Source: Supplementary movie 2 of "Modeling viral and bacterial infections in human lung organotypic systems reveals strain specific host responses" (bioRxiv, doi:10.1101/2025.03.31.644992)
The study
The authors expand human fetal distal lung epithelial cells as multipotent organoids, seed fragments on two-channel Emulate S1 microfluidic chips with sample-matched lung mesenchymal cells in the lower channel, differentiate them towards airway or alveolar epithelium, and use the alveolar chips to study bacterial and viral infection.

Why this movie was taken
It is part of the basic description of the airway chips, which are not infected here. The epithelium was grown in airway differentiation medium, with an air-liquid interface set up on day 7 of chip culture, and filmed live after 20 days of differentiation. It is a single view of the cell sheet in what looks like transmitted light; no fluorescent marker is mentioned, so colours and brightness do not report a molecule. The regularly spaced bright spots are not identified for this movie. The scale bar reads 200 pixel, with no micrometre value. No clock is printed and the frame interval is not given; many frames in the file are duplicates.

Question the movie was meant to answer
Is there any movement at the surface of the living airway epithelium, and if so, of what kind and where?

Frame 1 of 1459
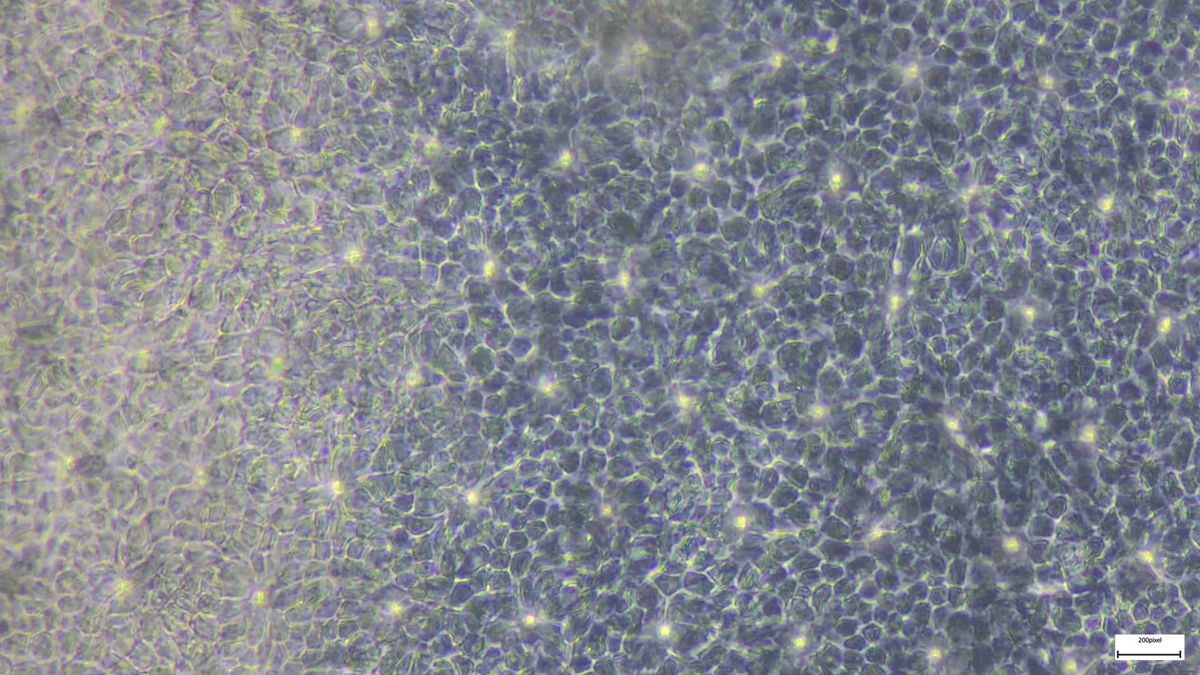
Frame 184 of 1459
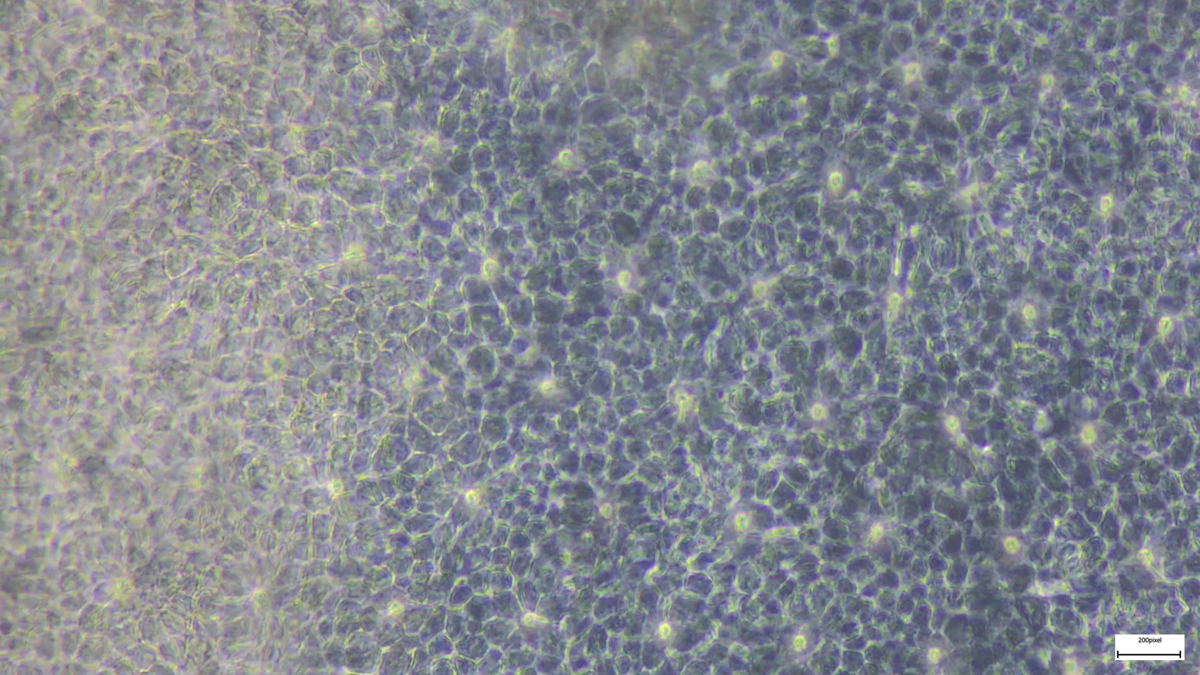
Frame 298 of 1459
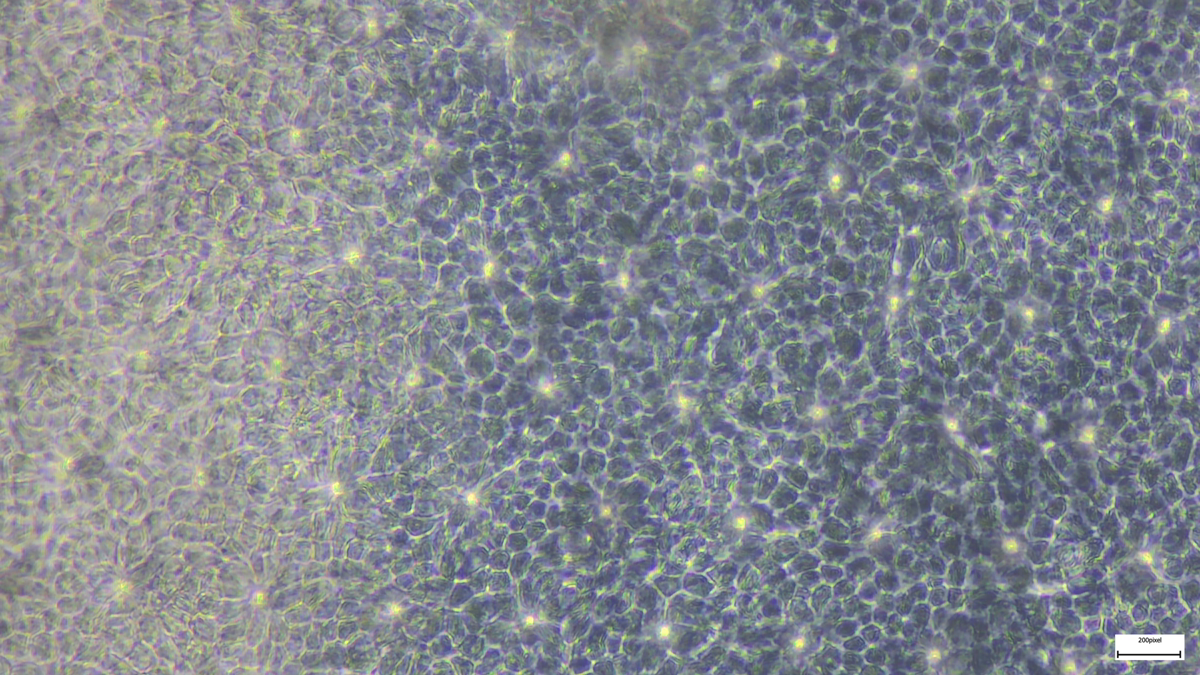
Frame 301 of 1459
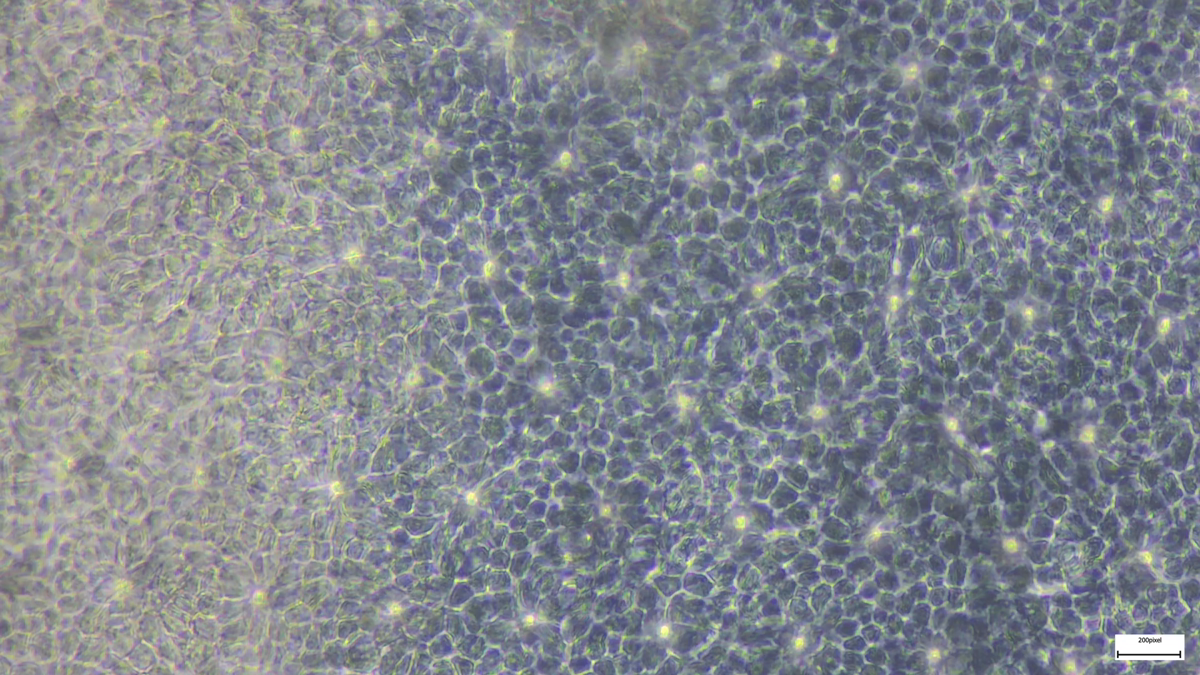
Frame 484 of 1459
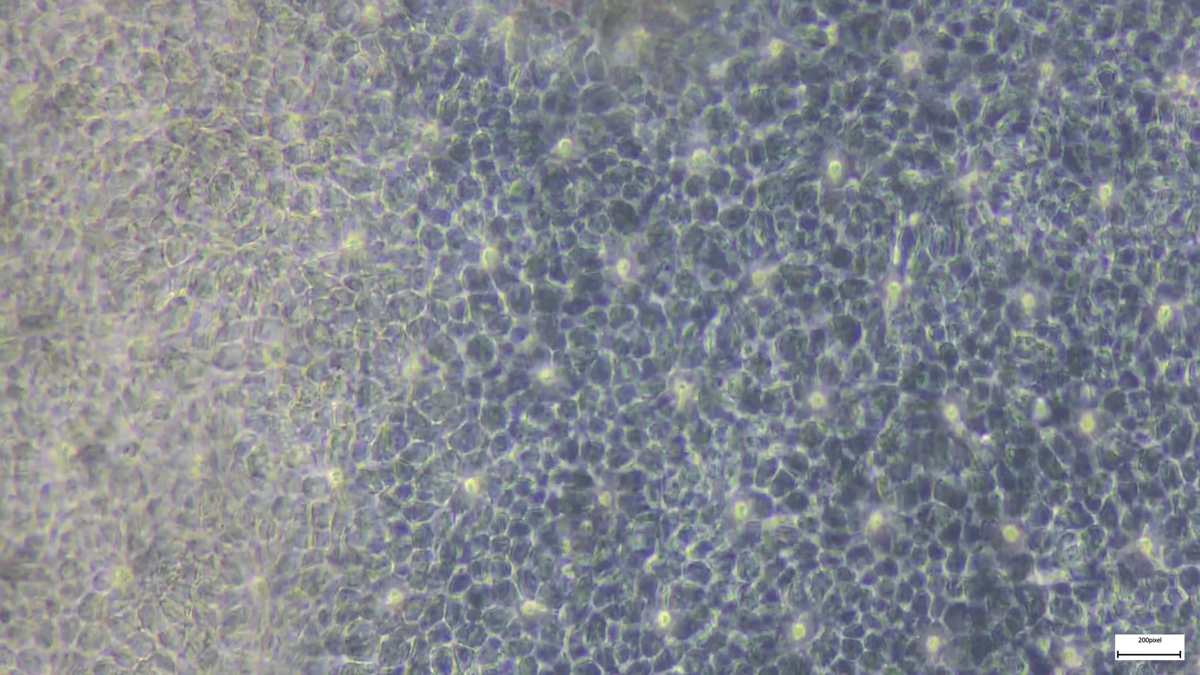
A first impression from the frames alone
A small, clustered minority of cells flickers rapidly and persistently, probably multiciliated cells. My frame-by-frame notes record rapid flicker confined to about 40 patches (about 2% of the view) while borders and pores stay still. The patches return at the same places relative to the pores after the chip is displaced. Established knowledge: motile cilia are anchored to the apex of individual cells and beat continuously. Inference: distal-lung-derived progenitors have made some working multiciliated cells by day 20. The clustering is the unexplained part: it could reflect clonal descent from ciliation-competent fragments, local Notch or mesenchymal signals, or visibility.

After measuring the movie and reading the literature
Beating cilia on scattered cells; grouping uncertain
In a lab-grown human airway lining, rapid flicker is confined to a few dozen fixed spots that move with the tissue, almost certainly the beating cilia the paper already reports, while an apparent grouping of the spots depends on how they are counted.

The deciding tests for cause could not be run: this field was not stained for cilia, beating was not blocked, and there is no clock. The tests for clustering were run and came out mixed.

What is seen is clear. Apart from stage movements, refocusing and the compression cycle, change is concentrated in small fixed spots. Of 58 spots in one late window, 57 and 58 recur in two other windows. Of the 43 whose tissue was in view before the stage jumped, 42 flicker at the shifted position, against 6.5 expected by chance. Whole maps correlate at about 0.96 with the shift and zero without. Camera, lamp and compression artefacts cannot do this. Spots cover 2.4% of the view.

The cause is inferred: beating cilia on a minority of multiciliated cells. The authors cite this movie for exactly that and report 3% +/- 1.6 multiciliated cells in such chips. The organoid movie, 1 of 1 opened, shows similar spots on its lumen wall. Active segmented cells number about 4%, or 1.6-6.9% across cut-offs. Apparent periods differ between spots and may be aliased, so I give no beat rate.

The reader's added point was clustering. My first count found about twice the expected neighbours within 70 pixels at x>430, and contrast weighting did not remove it. But over three thresholds and two overlapping stage positions, that excess reached p<0.05 in 4 of 6 tests, and nearest-neighbour distance in 1 of 6. One threshold gave no excess at all (p = 0.454). Large ciliated cells that appear as several spots could account for some of it. I therefore put real grouping at about 50%, in this one field, with clonality, Notch and mesenchymal signals all untested. Fig 2G shows tufts grouped to the eye in one panel, without comment. Cohesive clones including ciliated cells are known from mouse trachea, and maps of patchy beating are routine.

The pale zone is not empty: six faint spots recur in the late windows, and three of these were present before the jump. Injected flicker shows that contrast loss alone would not hide beating, but contrast loss with modest blur would. Changing focus also weakens flicker elsewhere. Visibility is thus a sufficient explanation for the gap.

In sum, the observation stands, and its main interpretation is very likely right and already in the paper. What remains new is a map and an unsettled hint of grouping.

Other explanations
Camera, lamp or compression artefact (<1%): against it, flicker moves with the tissue in 42 of 43 spots. Vibration or edge jitter (<2%): against it, fixed restricted places although sharp borders lie throughout; for it, flicker favours borders, which moving cilia above bright edges could also give. Debris or mucus stirred by cilia (about 15% for some spots): would still need beating. Clustering from large ciliated cells splitting into several spots, or from threshold choice (about 50%): for it, most nearest-neighbour tests are null and one threshold gives p = 0.454. Against it, excess neighbours remain in 4 of 6 heavily merged tests. Uneven contrast as cause of clustering at x>430: weighting by local contrast hardly changes it, but nearest neighbour there is also null (p = 0.11-0.15). Visibility as cause of the pale gap: contrast loss alone would not hide flicker (injected at 0.69: 4.8% of area versus 0.17% native), while adding 8 px blur does (0.17%); refocusing weakens flicker elsewhere too. Visibility is therefore sufficient, though not proved.

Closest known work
Nearest: source preprint 10.1101/2025.03.31.644992 (opened): same movie, same beating cilia, same minority. What is left is only a flicker map and an inconclusive grouping test. PMC10394421 (opened passages): maps beating-cilia coverage from video of airway cultures, down to single patches; same measurement type, different cultures. PMC4518462 (opened passages): mouse tracheal clones stay cohesive and include ciliated cells; possible mechanism, not tested here. PMC3804062 (opened passages): human airway clonal patches contain mixed types, so clonality alone need not give ciliated-only groups. PMC10202488 (abstract only): Notch choice between adjacent secretory and multiciliated cells. PMC12779159 (abstract only): simulates cilia cluster spacing and transport.

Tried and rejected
Beat frequency: no clock and possible aliasing. Frames 616-660 as another focal plane: only four usable differences, noisy. Border preference as biology: optical explanation likely and segmentation imperfect. Pale zone as a differentiation boundary: visibility is sufficient. Strong clustering, as I first reported it at 75%: lowered to 50% after threshold tests. The earlier-position test in a check drew its random sites from the later cell mosaic, without shifting it. Physical scale from pore pitch: no usable source found.

